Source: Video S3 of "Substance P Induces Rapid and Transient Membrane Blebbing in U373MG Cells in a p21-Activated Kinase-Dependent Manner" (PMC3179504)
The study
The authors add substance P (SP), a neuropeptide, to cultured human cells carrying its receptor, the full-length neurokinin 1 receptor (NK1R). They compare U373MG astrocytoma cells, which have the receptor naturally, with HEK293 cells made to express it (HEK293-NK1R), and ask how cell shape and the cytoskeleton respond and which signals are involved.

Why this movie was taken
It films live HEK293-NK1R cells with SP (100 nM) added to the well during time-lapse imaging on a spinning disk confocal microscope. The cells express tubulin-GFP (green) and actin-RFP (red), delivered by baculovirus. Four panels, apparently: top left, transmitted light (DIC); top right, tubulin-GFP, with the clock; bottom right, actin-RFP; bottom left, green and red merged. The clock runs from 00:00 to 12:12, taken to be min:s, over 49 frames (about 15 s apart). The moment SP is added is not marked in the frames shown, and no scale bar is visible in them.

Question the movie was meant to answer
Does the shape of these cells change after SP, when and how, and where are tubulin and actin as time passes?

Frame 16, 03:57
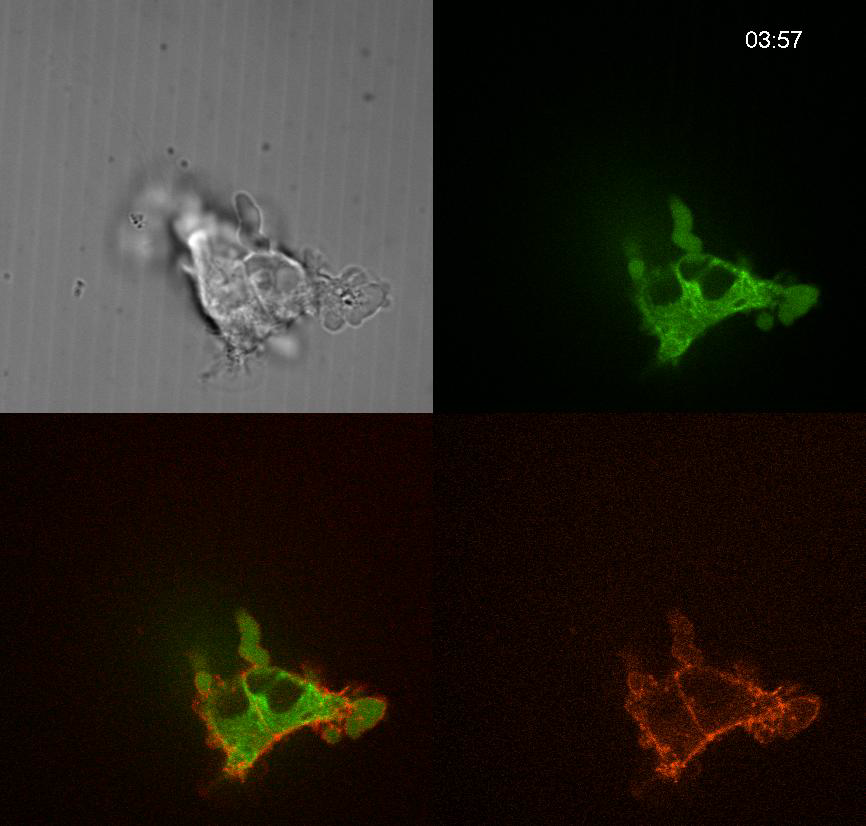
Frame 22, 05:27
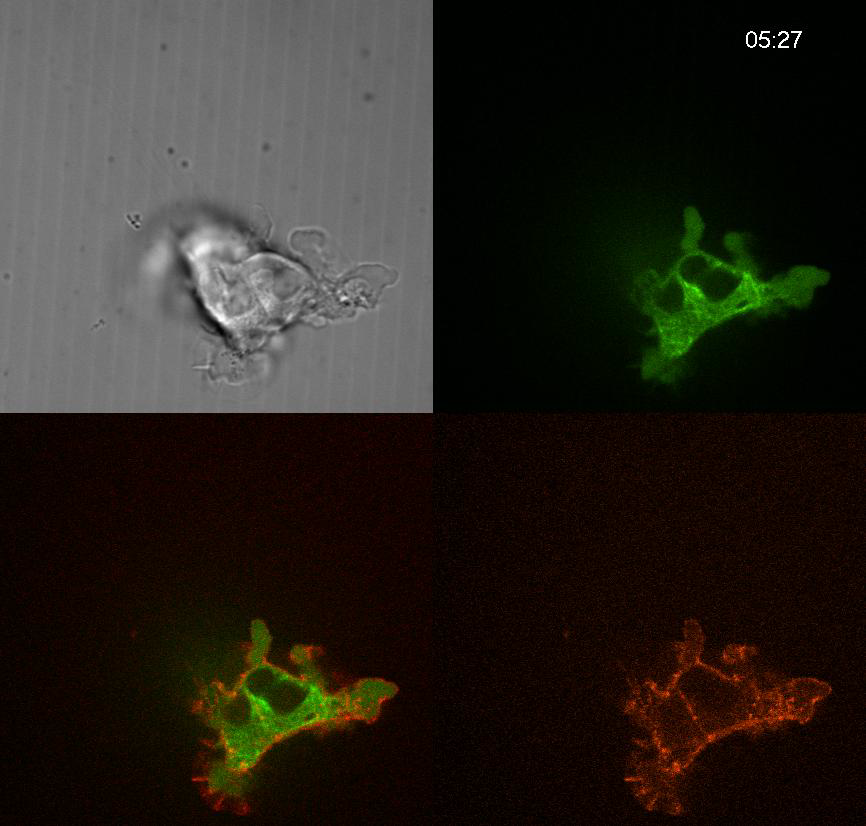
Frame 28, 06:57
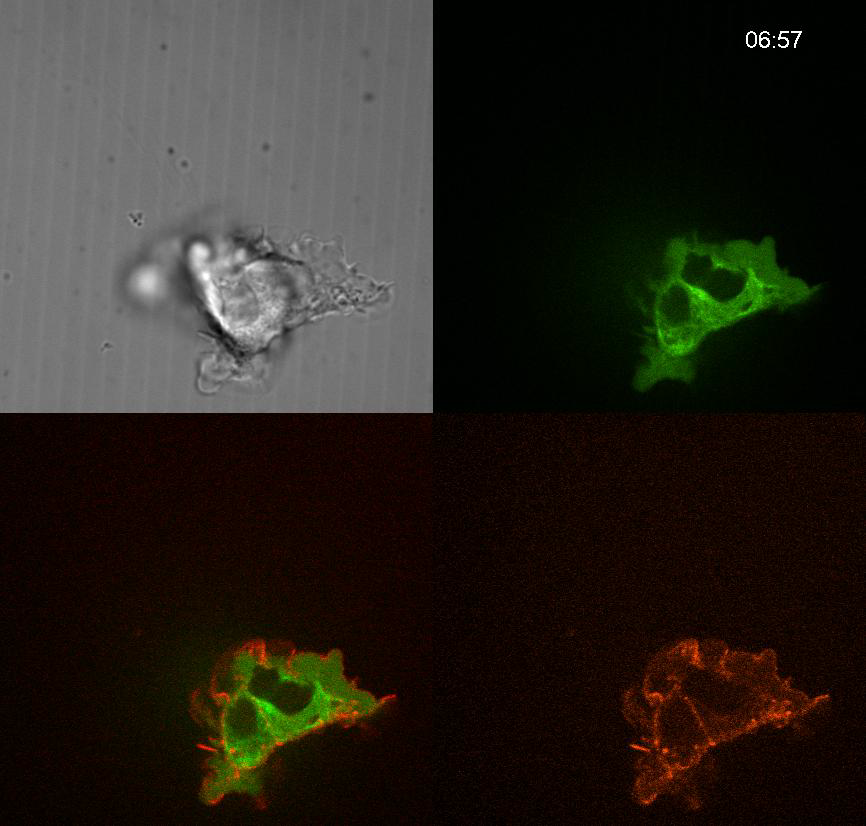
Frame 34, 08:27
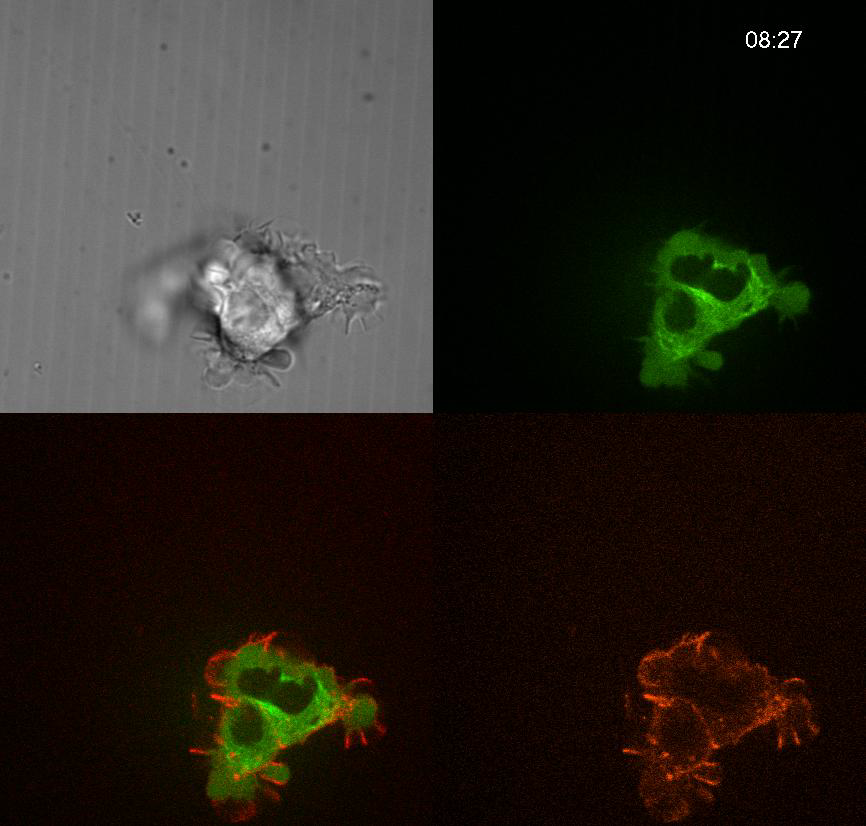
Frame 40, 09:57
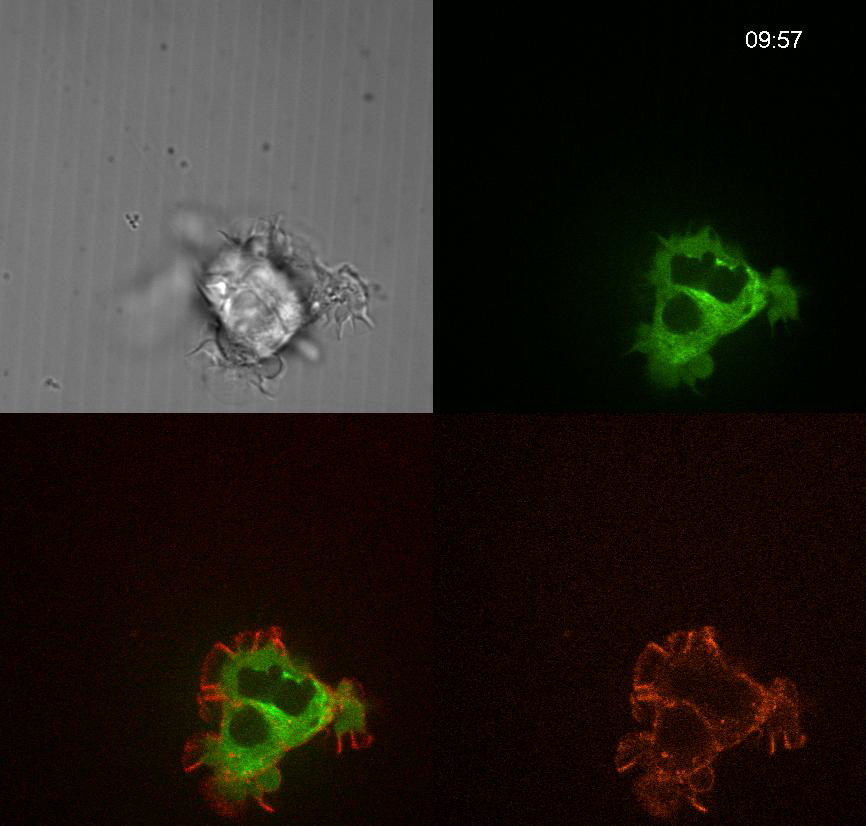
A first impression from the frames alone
The response changes in mode from bleb-dominated to bundle-dominated with no visible washout, while bodies stay compact. Blebs prevail at 03:57, sheets and blebs alternate from about 04:12 to 08:27, and discrete actin rods prevail by 12:12. The bodies do not respread. NK1R desensitises and internalises after SP (established), so falling contractile drive with recovering actin assembly is plausible. But persistent compaction means simple reversal is not the whole story: the edge and the body may adapt at different speeds (inference). Medium exchange and the actual SP time are not shown.

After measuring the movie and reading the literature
Bulging cell edges gradually become spiky
In one filmed pair of cells given substance P, smooth bubbles at the edge are gradually joined by flat sheets and short actin spikes while the cell bodies stay rounded, a sequence the authors largely show and describe as blebs forming ruffles and new attachment points.

What could not be tested comes first. There is no adhesion marker, signalling readout or unstimulated control, and the only other HEK293-NK1R movie ends 04:39 after SP, with 3 of 3 panels still blebbing. Everything below concerns 1 pair of cells.

In that pair the edge does change. Smooth blebs dominate around 03:00-04:00. A first actin rod appears near 04:27, the upper margin becomes a ruffled sheet by 06:00-08:00, and by 12:12 the outline carries straight actin rods, also visible as DIC spikes. An oriented-line filter gives 1.3 rods per frame early and 8 at the end. An earlier counter gave the opposite trend, but its overlay missed obvious rods.

The change is an overlap, not a clean switch. Rods dip to 3-4 at frames 43-44. Blebs still bulge beside rods at frames 34-41. Edge gain falls, surges to 350 px per frame in frames 34-36, then settles near 101, while edge loss hardly changes. The right tip goes from rod to lobe and back to rods. Rod contrast rises about 1.5-fold, no more than the fall in median actin explains, so rods become more numerous but not clearly brighter.

The bodies stay compact, yet the outline widens by 39% up to frame 40 before shrinking slightly. Rounding of the body and spreading of the edge go on together.

The best reading, inferred at about 50%, is that blebs touching the glass rebuild actin, flatten and anchor. One lobe was followed gaining rods within about 30 s; at another site rods preceded a bleb. Retraction fibres or independent spikes may explain part. Receptor desensitisation with falling Rho is untested; the late burst, unchanged retraction and the paper's report of hours of blebbing with persistently low impedance do not favour it as a simple account. RhoA-mDia2 signalling can itself support filopodia (abstract).

The paper already holds most of this. Citing this video it reports new adhesion points and ruffles from HEK293-NK1R blebs; Table 1 lists adhesion points; Figure 5B shows the same field with peripheral actin rods at its 15-min panel. The 2012 follow-up repeats the adhesion statement. Figure 1G, with large blebs at 10 min, limits generality. What remains is a rough count and timing of rods in one pair: real, modest, and mostly shown already.

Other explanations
1) Retraction fibres left when lobes and sheets withdraw, about 20%. For: some rods stand beside or outside lobes, and net outline loss after frame 40 fits late rods. Against: the first rods and the right-tip rods appear while the outline is growing. 2) Desensitisation with falling Rho drive and recovering actin assembly (first reader), about 15%. For: edge gains are lower after frame 36; desensitisation is established knowledge and the paper notes internalisation. Against: expansion burst in frames 34-36, unchanged edge loss, continued rounding, and the paper's statements that HEK293-NK1R blebs last hours with persistently low impedance. No Rho, myosin or receptor measure. 3) Polymerisation-driven spikes independent of blebs, about 10%: fits rods that precede a bleb; not tested. 4) Optical or light effects, about 5%: debris stays sharp and spikes show in DIC, but there is no imaging-only control.

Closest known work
Nearest opened: PMC3179504 (source): same field, blebs leading to ruffles and new adhesions, rods visible in Figure 5B; left as new are only the naming, rough count and timing of the rods in this one pair. PMC3443220 (opened in passages): SP-induced protrusions in HEK293-NK1R stay attached and end up forming new adhesions; no actin rods in the passages read. PMC3616121 (opened in passages): filopodia and bleb-like protrusions with aquaporin 9, HEK-293 among the models; different trigger. PMC3782453 (opened, but only reference passages returned): filopodia and blebs in Theileria-transformed macrophages by title. Abstract openings only: PMC6302171, RhoA-mDia2 and filopodium formation after LPA, so spikes need not mean Rho is off; PMC8042443, Rac1-lamellipodial versus RhoA-blebbing modes; PMC4773234, lamellipodia combined with blebs. Leads not available: PMC2944031 and PMC3437886. Reference 21, the group's earlier HEK293 paper, was not found and not read; it may describe more.

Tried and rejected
First rod counter (Hessian ridge plus radial angle) rejected after its overlay missed bright rods and marked cortex and bleb rims; for the record it went the other way (13.0 rods early, 17.5 in frames 29-34, 9.0 late), and its radial fraction also fell (0.42 to 0.35). The replacement filter fits the visible rods better, but the choice was made after seeing the overlays. Whole-field tubulin outline includes haze from the detached upper cell and was not used for edge dynamics. Rod contrast and contour CV kept only as weak evidence. A clean switch rejected. Frame matching of the 15-min panel of Figure 5B was by eye; figure files were not in the sandbox. No separate bleb count or rod tracking was made.

